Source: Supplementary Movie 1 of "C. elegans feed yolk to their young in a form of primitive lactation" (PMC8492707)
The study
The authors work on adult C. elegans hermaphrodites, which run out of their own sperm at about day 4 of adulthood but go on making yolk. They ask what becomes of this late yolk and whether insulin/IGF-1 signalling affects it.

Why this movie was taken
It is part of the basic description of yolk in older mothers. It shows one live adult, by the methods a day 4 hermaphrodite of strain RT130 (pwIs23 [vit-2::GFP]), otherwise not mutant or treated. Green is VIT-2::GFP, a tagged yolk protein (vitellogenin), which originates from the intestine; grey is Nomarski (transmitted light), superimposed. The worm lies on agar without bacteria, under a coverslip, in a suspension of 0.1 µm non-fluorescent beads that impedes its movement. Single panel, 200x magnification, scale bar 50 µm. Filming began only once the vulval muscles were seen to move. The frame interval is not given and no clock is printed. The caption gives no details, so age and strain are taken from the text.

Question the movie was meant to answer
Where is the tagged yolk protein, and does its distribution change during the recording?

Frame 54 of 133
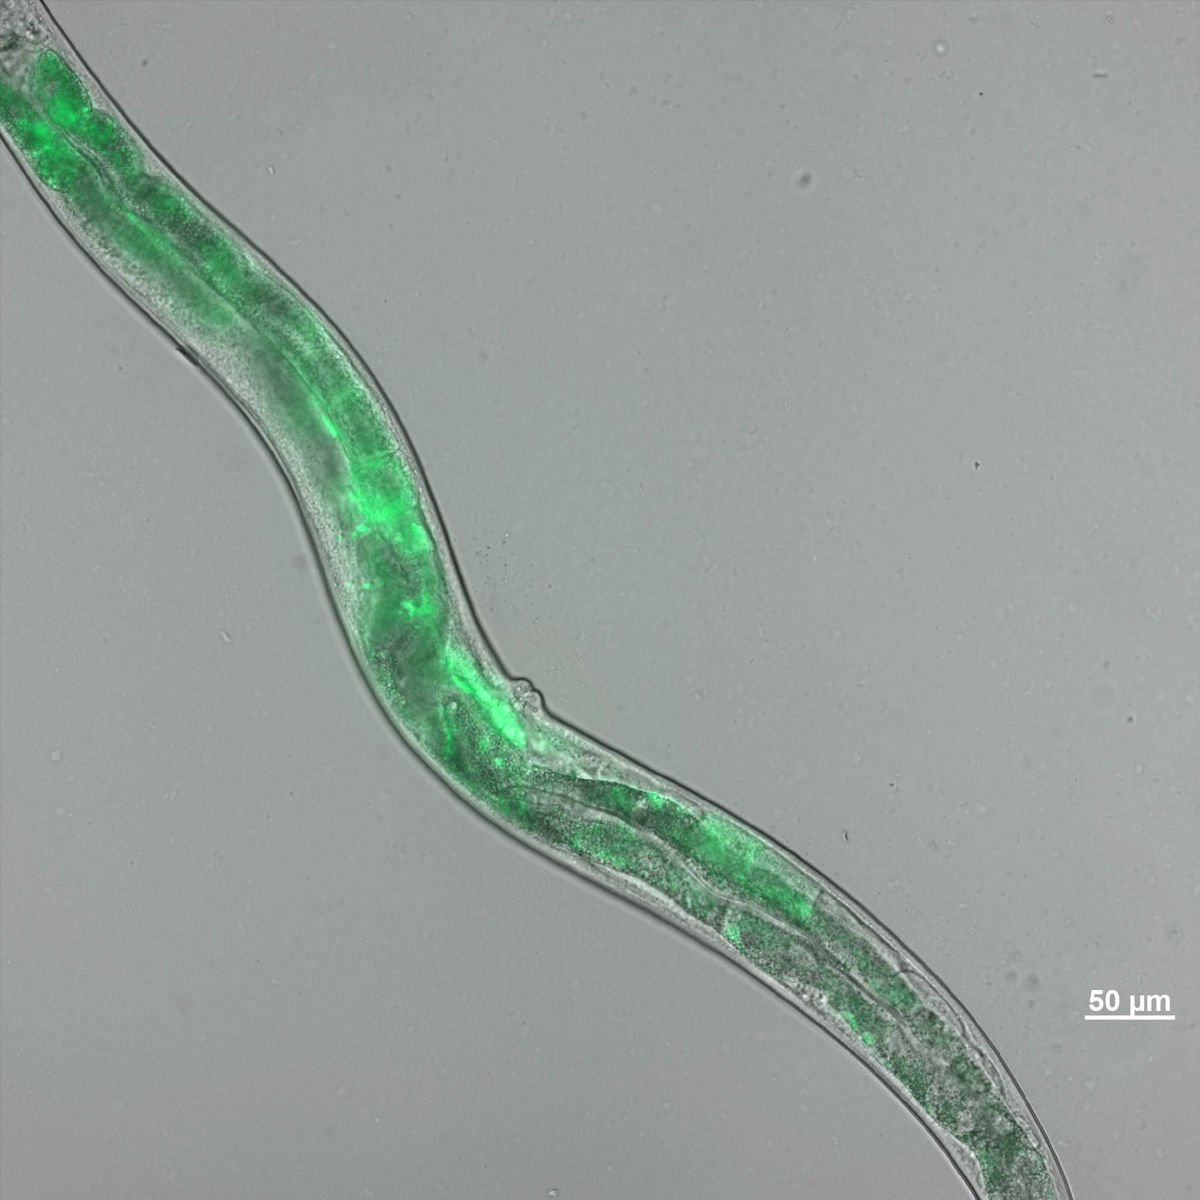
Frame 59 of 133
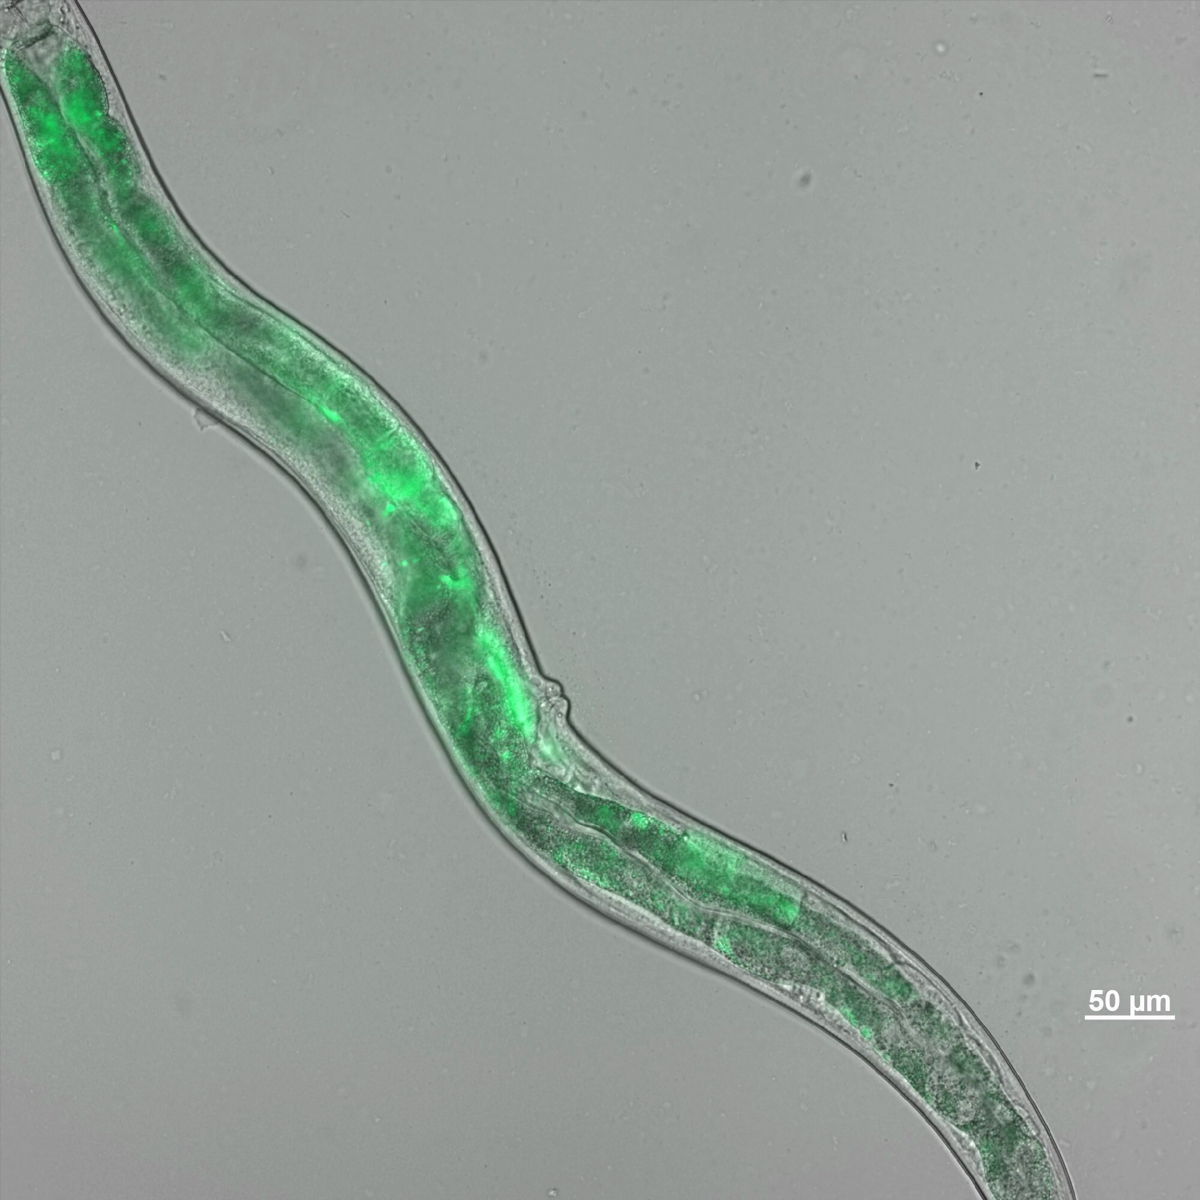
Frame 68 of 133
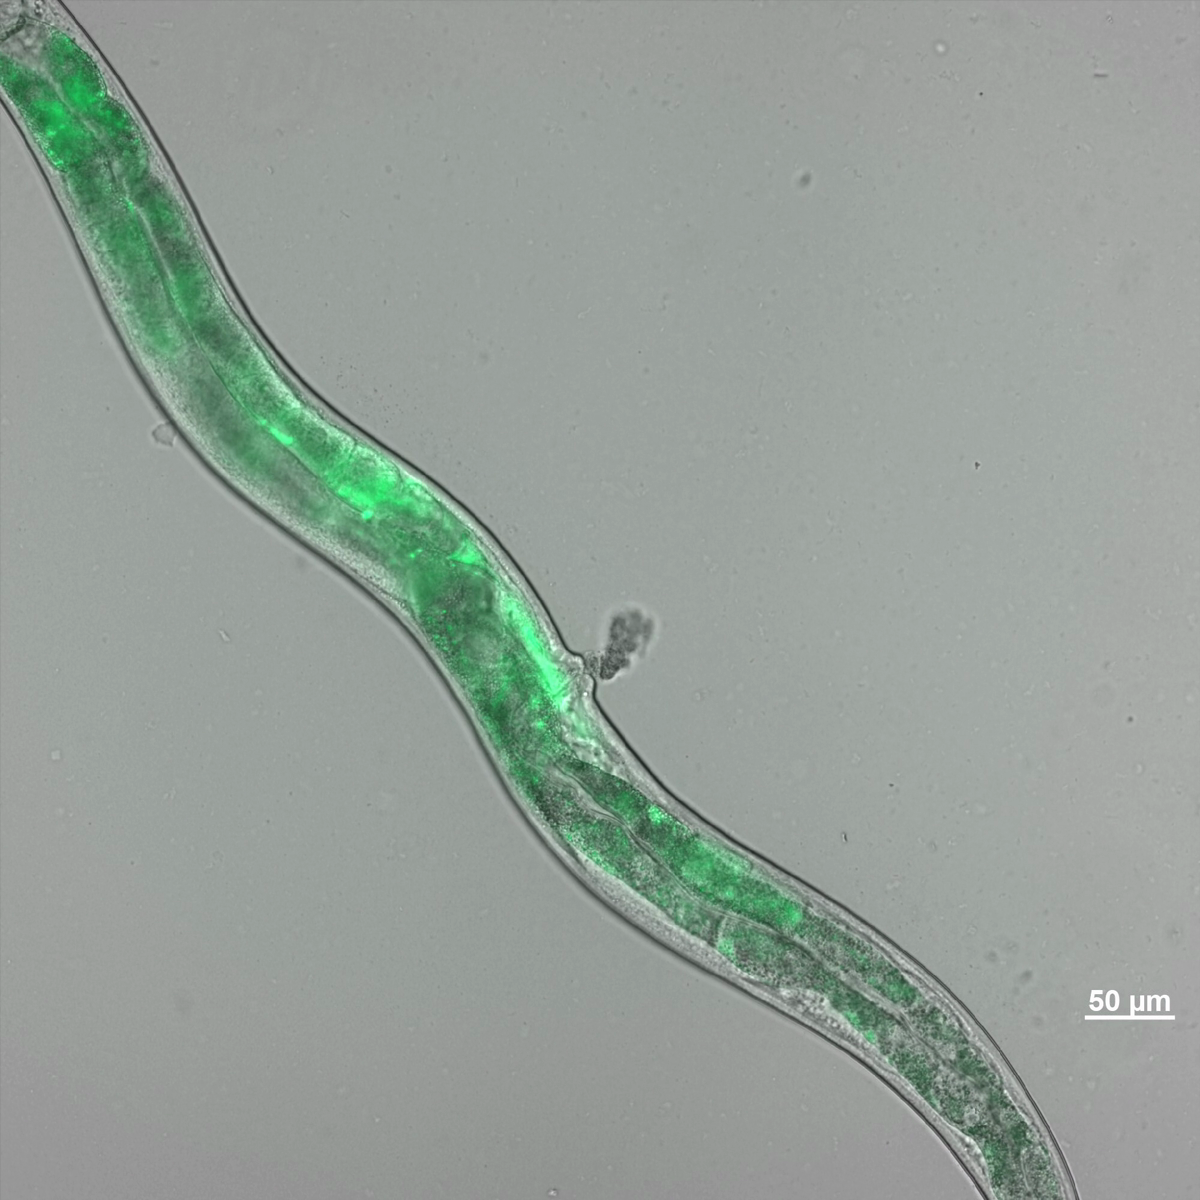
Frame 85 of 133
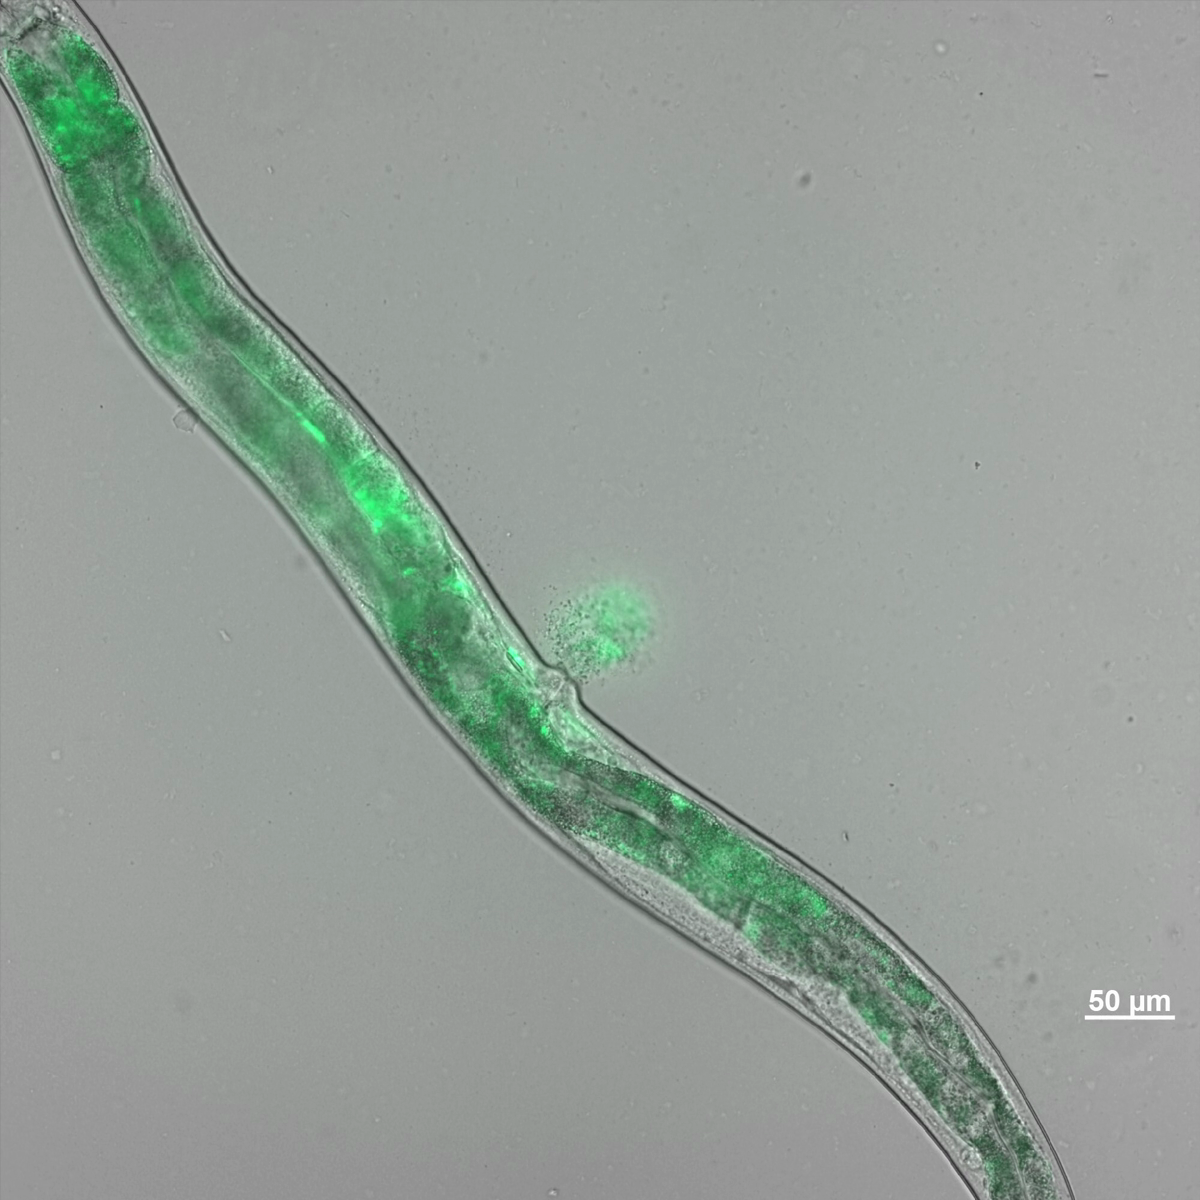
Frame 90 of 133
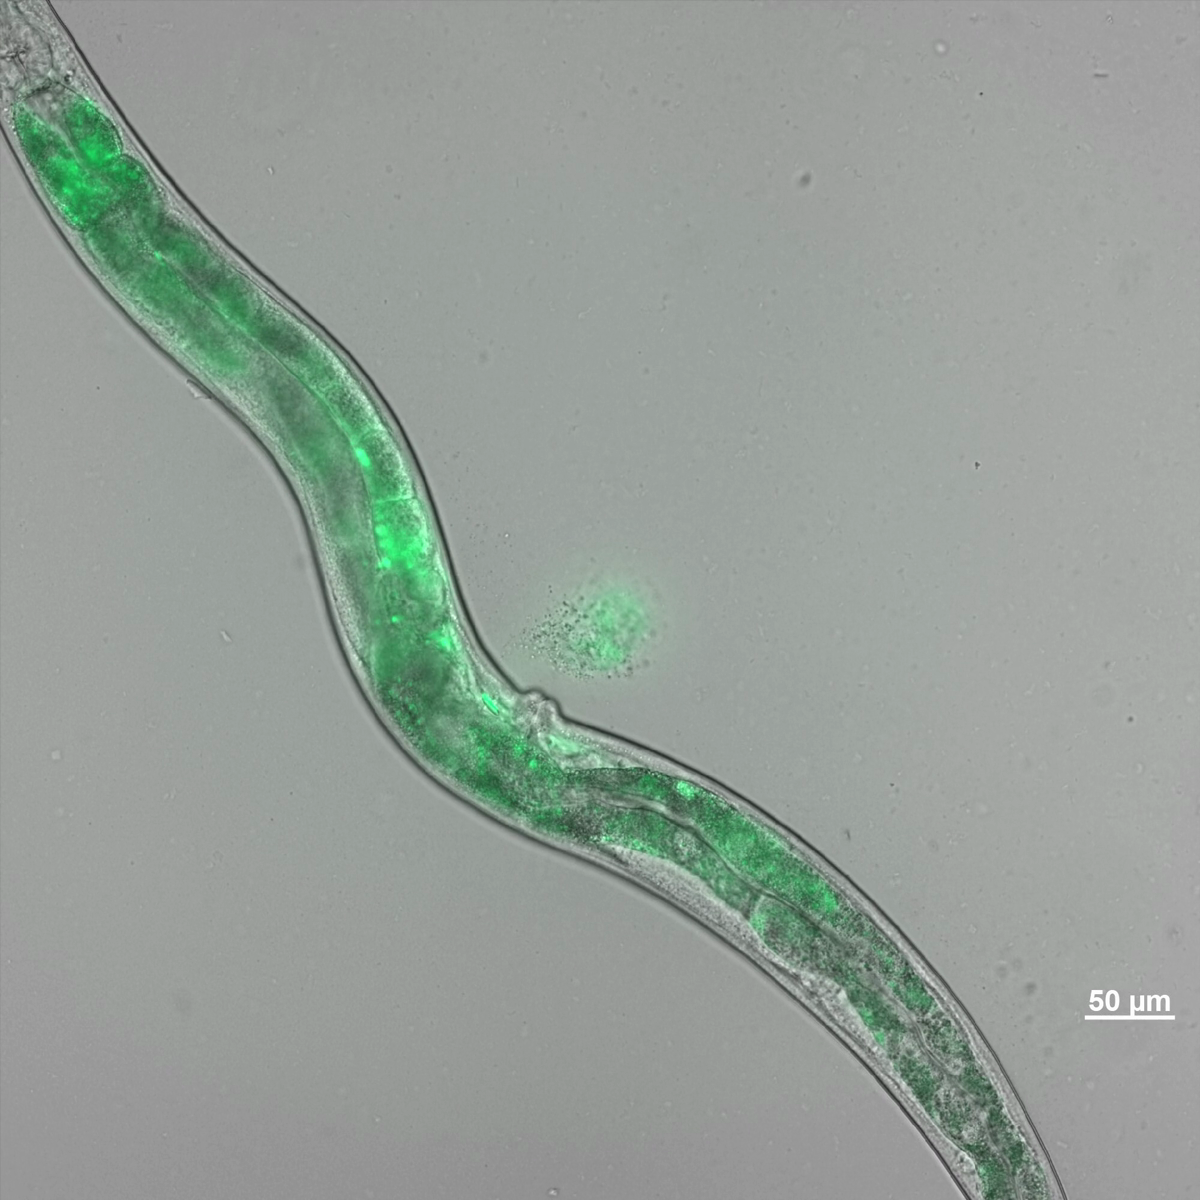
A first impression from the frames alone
A sperm-depleted mother vents most of a stored yolk pool through the vulva without a visible egg. Seen: the elongated VIT-2::GFP pool is intact to frame 65. By frame 72 it is a short remnant and a strongly labelled cloud stands at the vulval lips. A second loss by frame 83 leaves a sliver while the cloud gains label. No egg outline appears. Established: vitellogenin is provisioned to oocytes and the vulva is the egg-laying exit. Inference: yolk made after sperm run out is not only stored but exported by the egg-laying apparatus. This could dispose of surplus, or release a nutrient that offspring nearby could eat. The movie does not test use by offspring.

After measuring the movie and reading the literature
Older worm squirts stored yolk through its vulva
In the one worm filmed, a nematode mother listed as past her own sperm supply expels most of a stored pool of tagged yolk through her vulva in sudden squirts with no visible egg, which is exactly what the source paper reports and names yolk venting.

What this movie cannot test comes first: whether the pool lies inside the uterus, whether muscles expel it, whether sperm loss causes it, and whether larvae use it. It is one mounted worm, and the paper has no second movie.

The worm, a day 4 adult by the paper's methods, begins with a long bright pool of tagged yolk just anterior to and beneath the vulva. The first reader said that most of it leaves through the vulva without an egg. That is correct. I count four discharges, first seen at frames 12, 46, 68 and 82. No egg or intact cell is visible in any of the four. Two of the four deplete the pool. Bright area drops from 1544 to 412 pixels between frames 68 and 69, against a usual scatter of 48, and from 334 to 158 over frames 81-83. Outside green rises from about 1 to 185 units, then from 216 to 308. In frame 68 the grey image already shows a plume joined to the vulval lips while the green image still shows a nearly full pool, which dates the burst and shows the ejecta independently of fluorescence.

The two earlier puffs, missed by the first reader, exceed flanking controls about tenfold (29 and 33 against a quiet maximum of 2.7), but leave the pool's area unchanged.

Some measurements weaken the picture. The pool shrank from 2004 to 1736 pixels over frames 57-67 with no discharge seen. Inside loss and outside gain do not balance, and 20-34% of pool pixels are saturated. These figures are areas, not yolk mass.

Rupture is unlikely: the lips stay in place, nothing else comes out, and release is in separate discharges. Coverslip pressure may help but is not the whole cause, since the paper finds free yolk on ordinary plates. Uterine storage rests on the paper's 3D imaging. Muscle-driven expulsion is inference; the paper calls that control unexplored.

None of the main finding is new. The source paper states that yolk is vented through the vulva in brief bursts and cites this movie. Fig. 1c and Supplementary Fig. 1f show pool, plume and depleted uterus, apparently in this very worm. The idea that offspring eat it is the paper's main result, and insulin signalling promotes it. A later paper extends venting to other hermaphroditic nematodes.

What is left is minor: in one worm, two small puffs came before two emptying bursts. The finding is real, rightly read, and already the headline of its own paper.

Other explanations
1. Body-cavity yolk leaking through a ruptured vulva (about 3%). For: coverslip; the paper says yolk also accumulates in the body cavity; this movie has no 3D view. Against: lips stay in place, no tissue comes out; release is in 4 separate discharges, the lips looking closed between them; uterine yolk imaged by the paper. 2. Coverslip pressure as a contributor to size or timing (10-15%; not exclusive). For: mounted, impeded animal; cannot be tested, no unmounted movie. Against it as sole cause: free yolk is left on ordinary culture plates. 3. A broken unfertilised oocyte or embryo (about 3-5%). For: the cloud is granular and disperses. Against: in the two large bursts the source is an elongated, even green pool lost at the same step; no cell outline in 4 of 4. 4. Focus, bleaching or splice artefact (<1%). Against: the grey channel shows the ejecta independently; no background jump; no duplicate frames.

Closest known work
Nearest: PMC8492707 (the source, opened): same event, same movie, same explanation, plus nutrition tests. Left as new: only a frame-by-frame trace and the two small puffs in one worm. PMC10359416 (opened): venting in hermaphrodites but not females of three Caenorhabditis species pairs and one Pristionchus pair; vented yolk quantified from plate washes, no single-burst description in the passages read. PMC9649609 (opened): electron microscopy of yolk in ageing worms; cites venting. PMC6108400 (opened by keyword): gut-to-yolk conversion; keyword search found no venting. PMC5142809 (abstract only): egg-laying circuit activity, not yolk.

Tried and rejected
The automatic external sum was contaminated by body green in frames 1-60. A small disc at the lips was also unsatisfactory: it kept rising to frame 52 after the puff had faded by eye. Both were replaced for the puffs by a shell at fixed distance from the body with flanking controls, which is clean in quiet frames and recovers the large bursts at 69 and 83. In that shell, the step at 82-83 sits on an already labelled cloud and its frame-82 value falls before rising. Low-threshold external area rejected (tracks diffuse glow). Mass balance (-81 inside, +199 outside) fails and is not used: saturation, overlying gut, composite display. Frame interval could not be derived: stills at 0, 7 and 17 s matched by eye do not give one constant interval, so no seconds are quoted for this movie.

